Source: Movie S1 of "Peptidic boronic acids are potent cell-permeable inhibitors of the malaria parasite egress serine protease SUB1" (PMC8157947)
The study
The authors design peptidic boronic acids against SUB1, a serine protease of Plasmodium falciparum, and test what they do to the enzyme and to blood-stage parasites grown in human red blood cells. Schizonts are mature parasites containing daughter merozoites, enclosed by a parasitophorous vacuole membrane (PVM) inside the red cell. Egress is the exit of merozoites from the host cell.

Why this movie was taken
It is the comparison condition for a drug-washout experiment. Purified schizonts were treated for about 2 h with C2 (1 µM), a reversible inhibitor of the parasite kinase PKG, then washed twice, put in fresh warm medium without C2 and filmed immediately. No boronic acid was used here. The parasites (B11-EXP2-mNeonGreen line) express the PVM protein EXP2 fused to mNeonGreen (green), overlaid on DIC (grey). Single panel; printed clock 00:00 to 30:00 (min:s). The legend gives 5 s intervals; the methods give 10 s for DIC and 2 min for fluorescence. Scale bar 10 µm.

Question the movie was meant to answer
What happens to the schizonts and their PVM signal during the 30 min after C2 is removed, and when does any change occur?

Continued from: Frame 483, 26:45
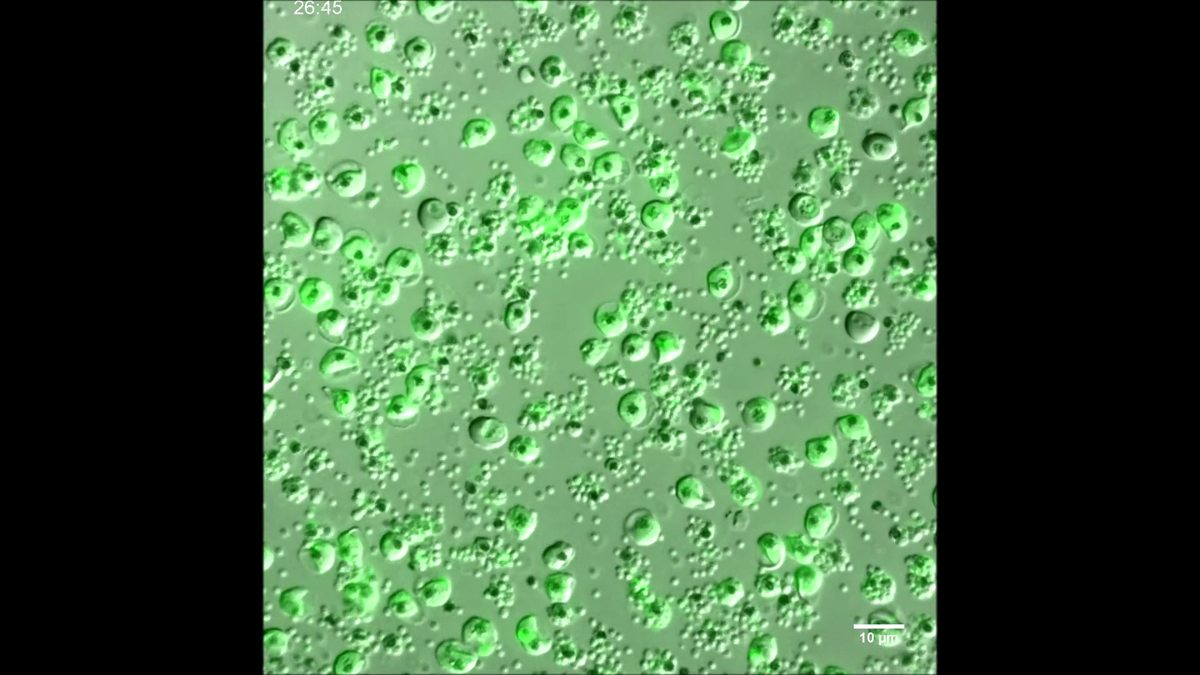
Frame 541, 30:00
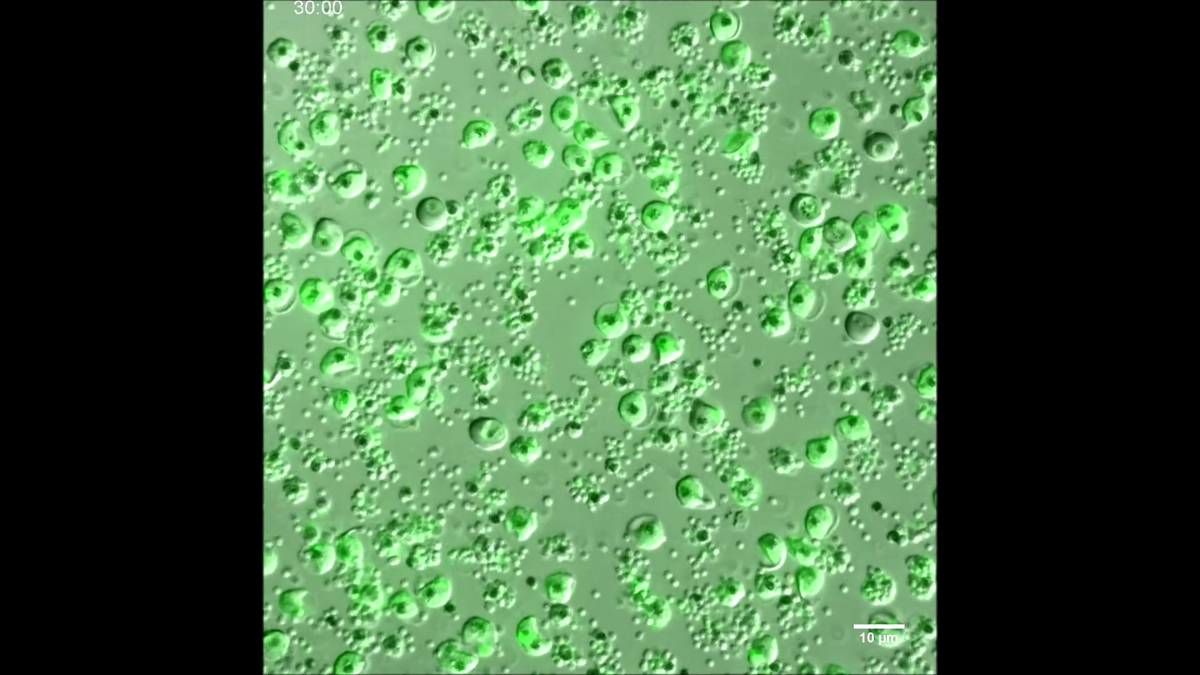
Egress continues to the end but at a low rate: roughly six to ten more schizonts open, and about 70 to 80 of some 190 cells remain compact 30 minutes into filming. Most of these are labelled schizonts that may be less mature, slower to restore PKG signalling, or no longer viable.

Late responders still move fast. A weakly labelled cell is closed at 27:20 and a merozoite rosette by 27:50, a further case where low EXP2 did not predict failure. A labelled schizont closed at 28:25 has opened by 28:55, and another, still compact then, has dispersed by 30:00. Unopened cells still hold roughly three quarters of the EXP2 signal they had at 4 min, so slow dimming, probably partly bleaching, cannot explain the drops that opening cells show within seconds. The medium between cells is nearly twice as bright in the EXP2 channel as before egress, as expected if PVM fragments have spread through it.

Overall, the first PVM loss came at about 05:40 and the first merozoite release at about 06:25; openings were fastest near 12–15 minutes, then continued as a long tail. The C2 block is therefore reversible in many parasites, though not synchronously. SUB1 discharge upstream is inferred, some PVM remnants persist, at least three rosettes formed before 10 min never dispersed, and I see no convincing invasion.

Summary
C2 holds mature schizonts before egress by blocking PKG. After washout, PKG should recover and discharge SUB1 into the vacuole, where it processes the substrates that lead to rupture of the PVM and then the red cell membrane; none of these molecular steps is visible here. From 00:00 to 04:05, schizonts settle but stay compact, with EXP2-mNeonGreen retained around a single haemozoin clump. The first loses most of its EXP2 signal at about 05:40 and releases merozoites at about 06:25. About ten have changed by 07:50, thirty to forty by 11:40 and roughly twice that by 15:25, the fastest interval. Egress then continues more slowly to 30:00, when about 70 to 80 of some 190 cells remain closed. A committed schizont usually loses part of its EXP2 signal within 10–20 s as its merozoites become distinct, holds as a rosette for seconds to minutes, then disperses with a second drop in signal; a few burst without a visible pause. This order fits PVM breakdown before host-membrane rupture. Meanwhile the medium nearly doubles in EXP2-channel brightness, probably from dispersed PVM fragments. Neighbours open minutes apart, so each parasite appears to set its own timing. I saw no convincing invasion.

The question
After C2 removal, many schizonts, probably somewhat more than half, break open and release merozoites, and EXP2 signal falls as each one opens. PVM loss starts at about 05:40 and merozoite release at about 06:25 into filming; openings are fastest around 12–15 minutes and tail off through 30:00. The clock omits the washing time. The movie answers what happens and when clearly: compare 04:05 (closed), 15:25 (many open) and 30:00 (merozoite clusters among closed cells). It also answers much of the PVM question: fluorescence changes every 5 s together with DIC, and in cells with enough label its first fall precedes dispersal. Unopened cells dim by only about a quarter over the movie, too slowly to explain these drops. The host membrane is unlabelled, so its rupture is read only from dispersal. No cells kept in C2 are shown, so release from the block is inferred. The companion movie, filmed after washout of boronic acid 3j, shows no egress, intact cells dimming by about a fifth, and no brightening of the medium, which ties the brightening here to egress.

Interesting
1. Many schizonts still closed at 30:00 are smooth, with a visible crescent of host cell, whereas many that opened were lobed and filled their host. Non-responders may be less mature, with more host cytosol left. Low to moderate confidence, as I did not score this systematically and several late responders were smooth too. Test: score shape at 04:05 against egress time, with a segmentation or maturity marker.

2. Bright EXP2 patches persist for minutes in some opened clusters, while other label appears to spread into the medium. PVM fragments may stay attached to the residual body or merozoites instead of dispersing. Sure that the label persists, unsure where. Test: fast confocal imaging with a second PVM marker and a merozoite surface marker.

3. Rosettes last from a few seconds to about four minutes before dispersing, and at least three hold together for more than 20 minutes, to the end. Host membrane or cytoskeleton rupture, or merozoite detachment, may be a separate step that can fail; parasites lacking the vacuolar enzyme LCAT also leave clumped merozoites (PMC10325081). Moderate confidence. Test: label the red cell membrane and block SERA6, or impair MSP1 processing, then time each step.

